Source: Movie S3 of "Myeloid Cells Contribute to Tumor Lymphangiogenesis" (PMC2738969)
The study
The authors ask whether cells from the bone marrow take part in forming lymphatic vessels in mouse tumors. They use bone marrow transplants, lineage tracing and macrophage depletion in mice, and culture assays on Matrigel.

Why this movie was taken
It is part of the culture assays. Macrophages grown from the bone marrow of actin-GFP mice were mixed with SV-LEC, an immortalized mouse lymphatic endothelial cell line, and seeded on Matrigel in endothelial growth medium with LPS. Filming followed 24 h of co-culture. The methods give one picture every 10 min for 12 h, which fits the 73 frames. It is a single grey phase-contrast panel; no separate fluorescence color is shown. The caption says that macrophages are told apart from SV-LEC by their bright signal in phase contrast, and that the SV-LEC form a compact structure. SV-LEC were also Hoechst-labeled, but no separate nuclear channel is shown. No clock or scale bar is printed; the scale is not stated.

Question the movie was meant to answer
How do the macrophages and the SV-LEC structure behave relative to each other over time, and does the outline of the structure change?

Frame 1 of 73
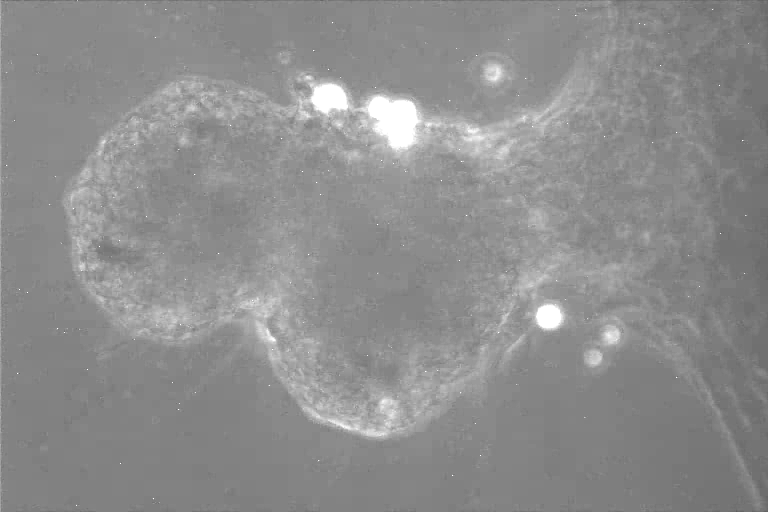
The SV-LEC have already pulled themselves together into a compact, lobed mass after 24 h on Matrigel. Endothelial cells on this laminin-rich gel typically adhere, pull on the matrix and on each other, and gather into cords or clumps held by cell–cell junctions. Here the mass has two rounded lobes with a cleft between them and merges on its other side into a broader expanse of cells, where fibrous strands run outward. The smooth, arched borders between these parts suggest a cohesive tissue under contractile tension, and the faint lines leaving the cleft may be strained matrix or thin cell processes; a still frame cannot show which.

The macrophages, identified by their strong phase brightness, are rounded. One cell and a small cluster sit against the upper border of the mass, and another lies near its lower flank. Dimmer round cells nearby are probably out of focus, and their identity is uncertain. Rounded shape alone does not show whether a macrophage is resting, loosely attached or dying.

LPS activates macrophages, which can then release cytokines, growth factors and matrix-degrading proteases. The movie will test whether they stay on the surface, crawl along it or enter the endothelial mass, and whether its outline changes where they touch it.

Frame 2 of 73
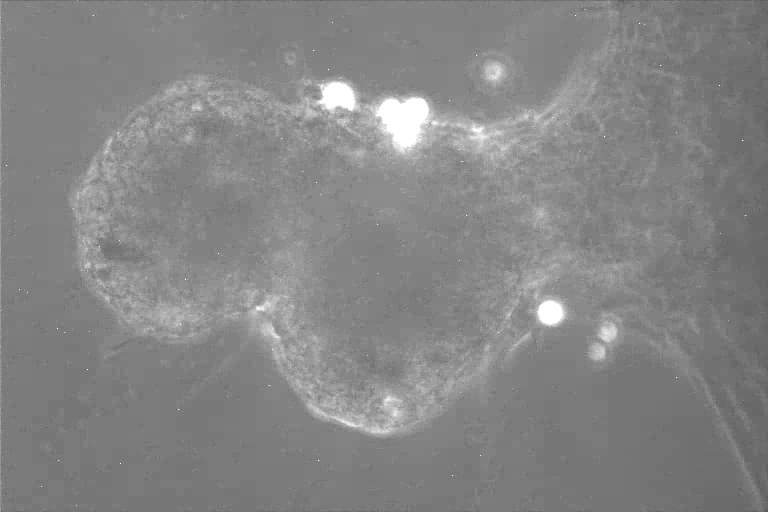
The SV-LEC mass is probably still contracting. In ten minutes the free lobe, the cleft and the middle of the mass shift slightly toward the broad cell expanse, while the strand on the far side and the isolated round cell above the mass hardly move along that axis, so stage drift alone does not explain this. Actomyosin pull, passed between cells through junctions and to the gel through adhesions, could produce such inward movement, but one interval cannot establish a trend.

The macrophages on the upper border move the same way, but more than one and a half times as far as the endothelium directly beneath them. They are probably not just carried: they may be crawling or rolling along the surface while it also moves under them. Within the cluster, the cells rearrange from an irregular clump into three distinct rounded lobes, so they probably shift against one another while keeping contact. The macrophage near the lower flank moves less along the axis of retraction and stays round. No macrophage visibly enters the mass, and its two-lobed outline is preserved.

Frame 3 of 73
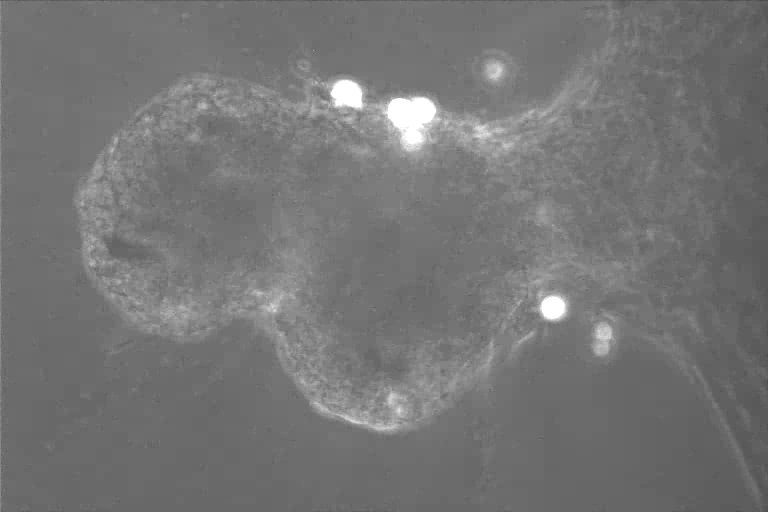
The SV-LEC mass keeps drawing toward the broad cell expanse, so a second interval in the same direction strengthens the case for contraction. The free lobe and the cleft both move that way again, while the isolated round cell above and the far strand stay put along that axis; the slight rise of the lower lobe is largely shared with the strand and may be drift. The two lobes move together and stay intact, as expected if actomyosin tension is shared through cell–cell junctions and anchored in the expanse.

The single upper macrophage again gets ahead of the endothelium beneath it, which favours active movement over passive carriage, while the cluster gains only slightly on the border. In the cluster, the cell nearest the mass is now distinct and dimmer than its two neighbours. It may be shifting in depth, flattening or starting to slip over or under the endothelial surface; the overall darker image could add to the dimming, and entry is not shown. The two dim cells beyond the lower flank pivot around each other while staying together, so they are probably adherent to one another.

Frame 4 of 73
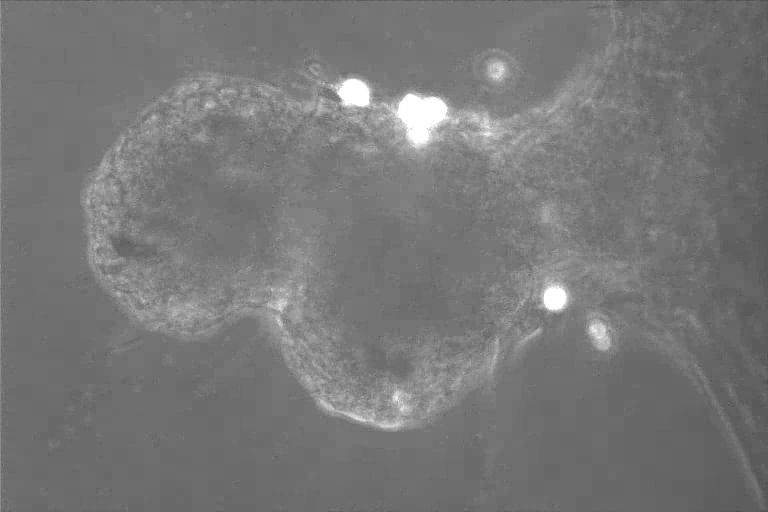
The SV-LEC mass keeps retracting toward the broad expanse for a third interval. The free lobe and cleft advance together, while the isolated round cell moves much less. This supports sustained contraction of a cohesive tissue.

The macrophages go on moving ahead of the tissue, now mainly within the cluster. The single upper cell gains only slightly on the border, but the cluster's two outer cells travel well over one and a half times as far as the adjoining tissue and the cell beneath them. They may be crawling or rolling over that cell, using contacts with one another and with the endothelium. The lower cell has brightened again, so its earlier dimming is better read as a passing change in depth or shape than as the start of entry.

The macrophage at the lower flank moves up toward the junction of mass and expanse, more than the nearby tissue does. It could be migrating or pulled by strained matrix. The neighbouring pair pivots and draws closer together. No macrophage visibly enters the mass.

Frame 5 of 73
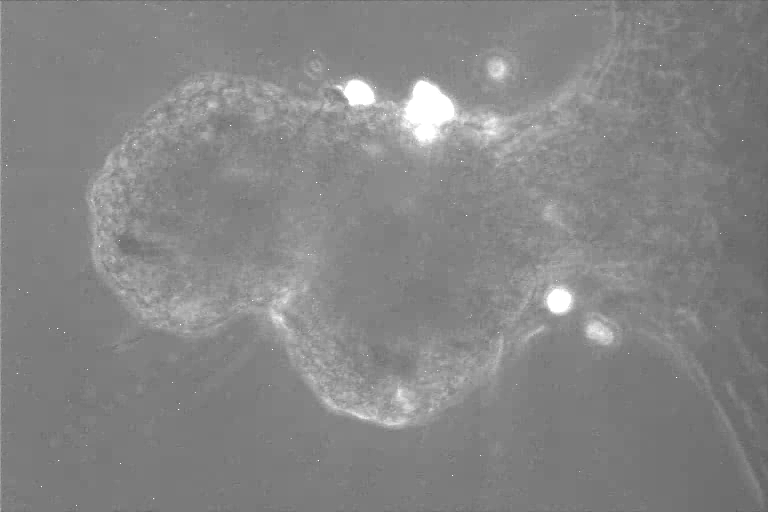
The SV-LEC mass keeps shortening toward the broad expanse, a little more slowly in this interval. The tip of the free lobe advances about half as far again as the cleft, so the lobe itself is probably compacting as well as being pulled along. The isolated round cell still barely moves, which argues against stage drift.

The macrophages at the upper border change shape as they travel with it. The single cell elongates and shows a short point facing the free lobe, perhaps a trailing tail or an adhesion being stretched. In the cluster, the two outer cells go from side by side to a more stacked, angular arrangement, one standing outward from the mass, while the cell beneath keeps its place against the endothelium. They probably reposition actively, but not yet inward.

The macrophage at the lower flank slips slightly outward again, so its earlier approach was not the start of directed entry. Its paired neighbours pivot again and stay together.

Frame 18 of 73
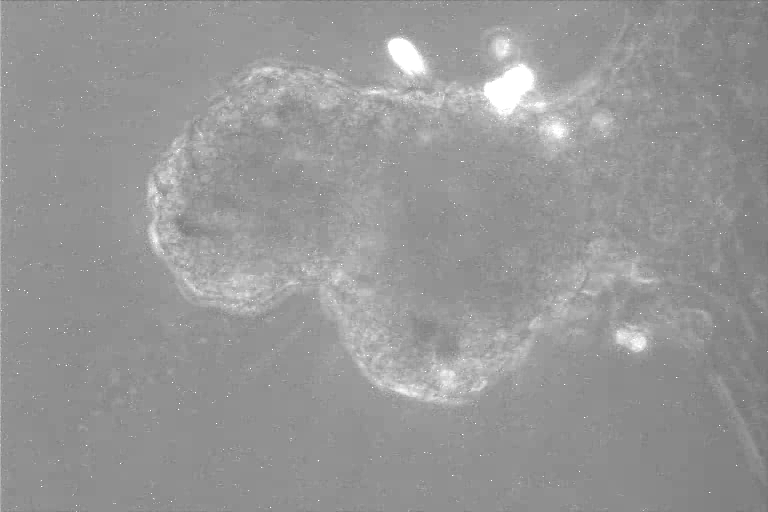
Over about two hours, the SV-LEC mass has continued retracting toward the broad expanse, with tip, cleft and lower lobe all displaced far more along that axis than the isolated round cell. The displacement falls from the tip to the cleft to the lower lobe, as expected if the tissue shortens while it is drawn in. The upward shift is largely shared with that cell and is partly drift. The two lobes persist, but the free tip now has a small notch, probably from uneven cortical tension; no macrophage is visible there.

The macrophages have begun to disperse along the endothelium. One left the upper cluster about 1 h 20 min into the movie and moved ahead of it along the border toward the expanse, which is good evidence of active crawling. That cell now overlaps the endothelial margin and has changed from sharp and bright to dim and diffuse within the last 40 minutes. It may be entering the mass, flattening, or moving above or below it. The single upper macrophage is elongated and stands outward, seemingly held by one end while the tissue slides past beneath it.

The lower-flank macrophage first shifted abruptly away from the mass to lie beside the pair, then vanished within one ten-minute interval. A loosely attached cell rolling or floating off fits this better than entry. The pair remains outside.

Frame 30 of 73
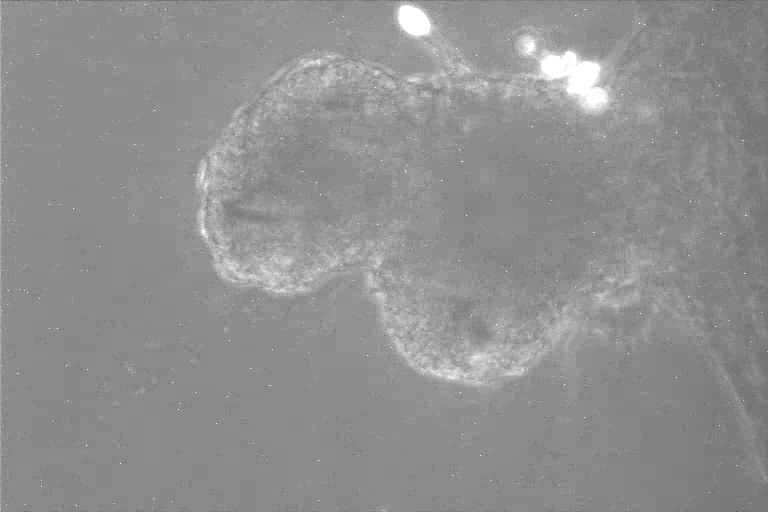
The upper macrophage and the SV-LEC mass are now joined by a visible tether, a local change in the endothelial outline. A tapered stalk, first visible about an hour and a half ago and longer since, runs from the upper border to this macrophage, which has moved outward while the tissue beneath it slid toward the broad expanse. The macrophage may be pulling out an endothelial projection, or the retracting tissue may be stretching the macrophage's own tail or attached matrix; phase contrast cannot distinguish these.

The mass continues retracting, the tip moving about a fifth farther than the cleft, so most of the motion is shared by the whole body and the free lobe shortens a little. Strands fanning from the lower flank suggest loaded matrix. The isolated round cell now moves about half as far, while the far strand moves much less, so this cell is probably moving itself or being carried and is a poorer fixed reference.

The clustered macrophages have opened into a chain along the border, with more bodies visible than before, so some were hidden or one divided. The cell that had blurred at the margin is bright again and touches this chain, so the earlier suggestion that it was entering is not supported. The lower-flank pair is gone: one cell disappeared first, then the other shifted abruptly over the expanse and blurred, which looks like detachment rather than entry.

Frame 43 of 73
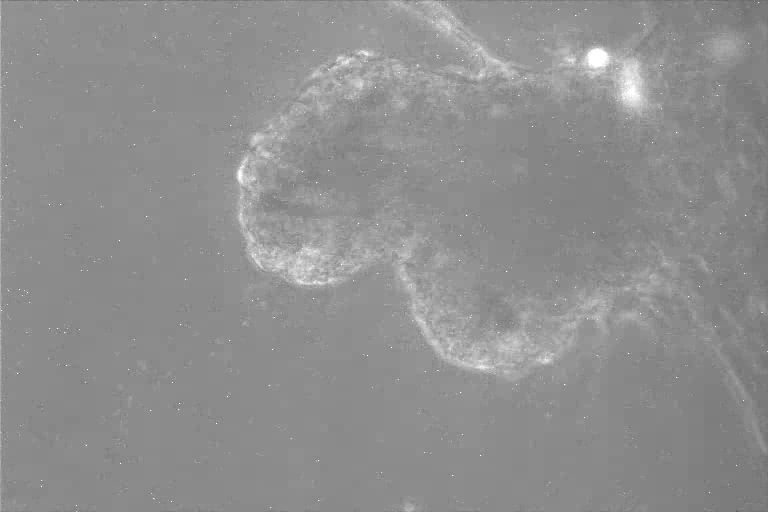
The macrophage-tipped tether has grown into a longer, thicker projection from the SV-LEC mass. Its macrophage moved outward and left the field, while the base was carried with the tissue toward the broad expanse, so both movements lengthened it. The base now forks and tents the upper border. The projection's width and its grainy texture, like the lobe margins, favour an endothelial extension over the macrophage's own tail, though coating by matrix remains possible. The macrophage may be leading it, or the retracting mass may be stretching it between two attachments.

The chained macrophages have dispersed. One separated early in this interval, moved quickly along the border onto the expanse and blurred as it went, so it left the compact mass rather than entering it. Another stays round and sharp at the border, while bright material beside it has become diffuse and elongated across the margin. Because its neighbour stays sharp, a general focus shift does not explain the blur. One or more macrophages may be entering, or passing over or under the endothelium. The isolated round cell vanished within one ten-minute interval, probably by floating off.

The mass keeps retracting, but its pace has dropped by about a quarter since the previous interval. Its two lobes are intact, and the tip moves about a third farther than the cleft.

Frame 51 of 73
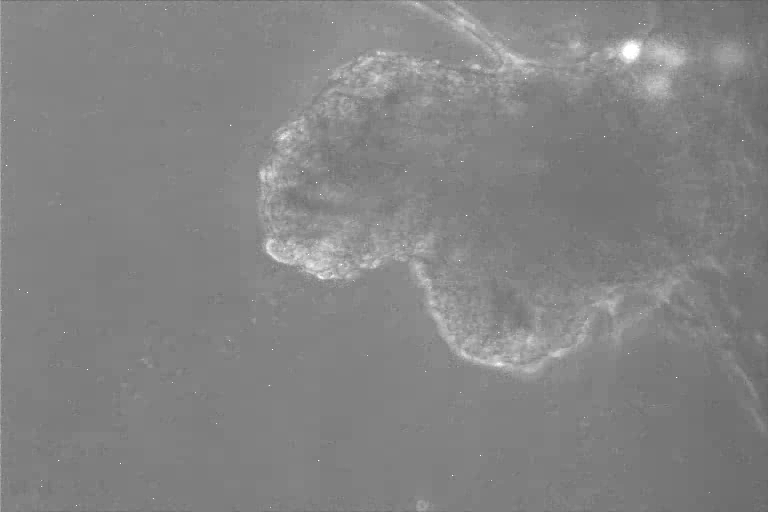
The SV-LEC mass is still being drawn toward the broad expanse, and its free lobe is compacting slightly. The tip advances somewhat more than the cleft, while a small round body well below the mass shifts the same way by a large part of that distance, so some of this movement is probably drift. The lobe's margin becomes more angular, and a small rounded bulge forms at its lower corner and persists. This could reflect uneven cortical tension or cells rounding at the edge; no phase-bright macrophage sits there.

The macrophages continue to rearrange along the upper border. The sharp one moves about twice as far as the projection's base, supporting active crawling. The diffuse material beside it has separated into rounded cells, one now next to the sharp macrophage and one still overlapping the margin. This weakens my earlier suggestion of entry: they more likely lie above or below the focal plane.

The projection persists and travels with its base, so it remains firmly joined to the endothelium.

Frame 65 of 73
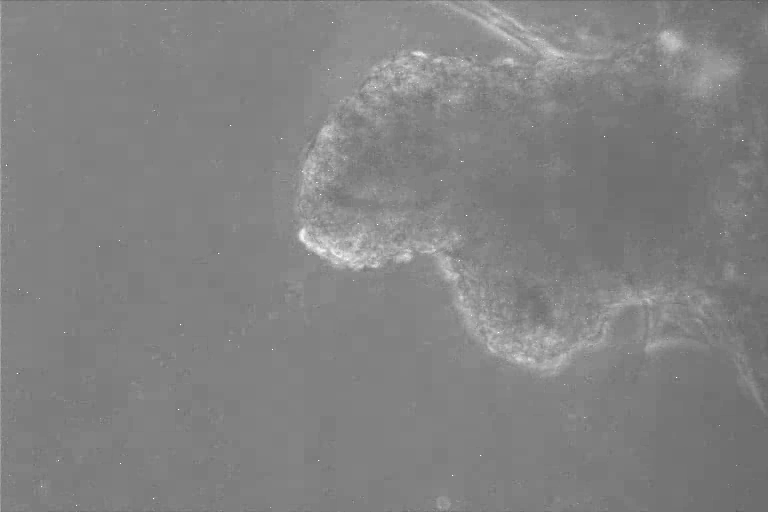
The SV-LEC mass keeps retracting while its free lobe shortens. The tip moves about a third farther than the cleft, and the cleft still moves farther than the free round body below it, so the shared shift is not all drift; that body could also ride on strained gel. The lobe blunts as it shortens, and its angular upper shoulder rounds off. Actomyosin tension could produce this compaction. The small corner bulge has sharpened into a pointed nub, and small knobs begin to show along the lobe's underside.

At the lower flank, the border has become a deep notch framed by a thin strand and an arched edge. The endothelium has probably pulled away between anchored points, leaving cell bridges or matrix under load.

The sharp macrophage has dimmed and no longer outpaces the projection's base, which moves about as far. Its two neighbours converge and blur into one diffuse patch over the endothelial margin. They may be clustering, spreading, entering or leaving the focal plane, so entry remains unresolved. The projection persists, its base now curving smoothly into the border.

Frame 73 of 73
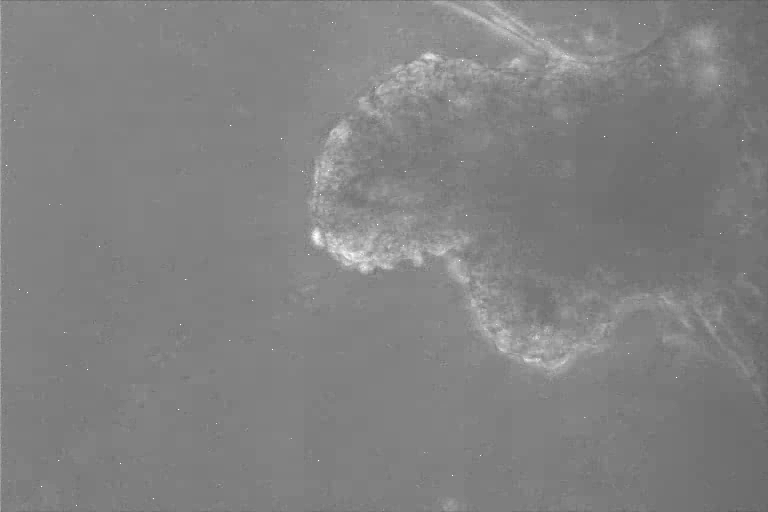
The SV-LEC mass keeps retracting toward the broad expanse, more slowly, with tip and cleft moving about equally, so the free lobe mostly translates rather than shortens further. The free body below moves roughly half as far, leaving some retraction beyond possible drift. The lobe's margin becomes more scalloped, with small rounded knobs along its underside and upper shoulder, probably because edge cells are rounding up under tension. The pointed corner rounds into a distinct knob of the same kind.

At the lower flank, the thin strand fades from view and the notch opens into a smooth arch, as if an anchor released; loss of focus is also possible.

At the upper margin, the last sharp macrophage becomes diffuse, and the patch beside it draws into a single rounded body, so two blurred bodies remain where three macrophages were followed before. Overlap, loss of focus or entry could hide the third. The macrophages thus stay associated with the endothelium and keep rearranging, but incorporation is not demonstrated. The projection persists, its base moving with the tissue. Overall, the outline changed by retraction, compaction and growth of this initially macrophage-tipped extension.

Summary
SV-LEC behave as a cohesive contractile tissue: actomyosin tension, probably shared through junctions and anchored in the gel, draws the two-lobed mass toward a broad cell expanse. In other cultures on Matrigel, myosin II contractility drives such condensation (PMC6834294); here it was not tested. Over the first 2 h 50 min (frames 1–18) the free tip moves about ten times as far as the isolated round cell, so drift alone cannot explain retraction. The tip's pace falls steadily, by more than half between the first and last hours, and the free lobe shortens by more than a quarter. Late movement includes some drift, but the tip still moves about twice as far as the free body below the mass (frames 51–73).

Macrophages at the upper border outpace the endothelium beneath them from the first interval, probably by crawling or rolling. One leaves the cluster at about 1 h 20 min (frame 9), overlaps the margin, blurs, and later rejoins the others, sharp again (frames 27–30). Another becomes tethered to the mass by about 3 h 20 min (frame 21) and leaves the field by 6 h 20 min (frame 39), while the tether thickens into a persistent projection. A third moves off over the expanse and blurs (frames 32–43). Loosely attached cells at the lower flank shift away or vanish abruptly. By 12 h two blurred bodies overlap the margin, the lobe edge is scalloped and the lower flank has become a smooth arch.

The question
The movie answers this partly. Macrophages associate closely with the SV-LEC structure and move along its margin, and the outline clearly changes: the free lobe compacts, the lower flank is remodelled, and a projection grows where a macrophage was attached (frames 21–51), persisting to frame 73. Incorporation is not shown. The bright signal that the kymograph records at one fixed site from about frame 22 to 38 ends because the macrophages move past that site along the border; they can be followed onward. Their later blurring (frames 58–73) could mean entry, spreading or a change of depth, and some blurred cells earlier became sharp again. Without a macrophage-free control, the outline changes cannot be assigned to macrophages.

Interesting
First, the projection outlasts its macrophage's departure from view. The macrophage may guide an endothelial sprout, or the retracting mass may stretch a strand held at its far end. I am confident that it forms, but unsure of its composition and cause. GFP plus an endothelial marker in a wider field, with laser cutting of the strand, would distinguish these.

Second, compaction is directional: both lobes shorten by roughly a quarter along the axis of retraction, while the lower lobe keeps about the same depth below the cleft. Tension may run mainly toward the expanse, where the tissue is anchored. Confidence is moderate, because the third dimension is unseen. Beads in the gel, three-dimensional imaging and a ROCK inhibitor or blebbistatin would test it.

Third, the free edge turns from smooth to knobbly as retraction slows. Edge cells may be rounding under tension, loosening their junctions or dying, perhaps influenced by LPS. The change is clear, but its cause is a guess. VE-cadherin imaging and a live caspase reporter, with and without LPS and macrophages, could separate these.

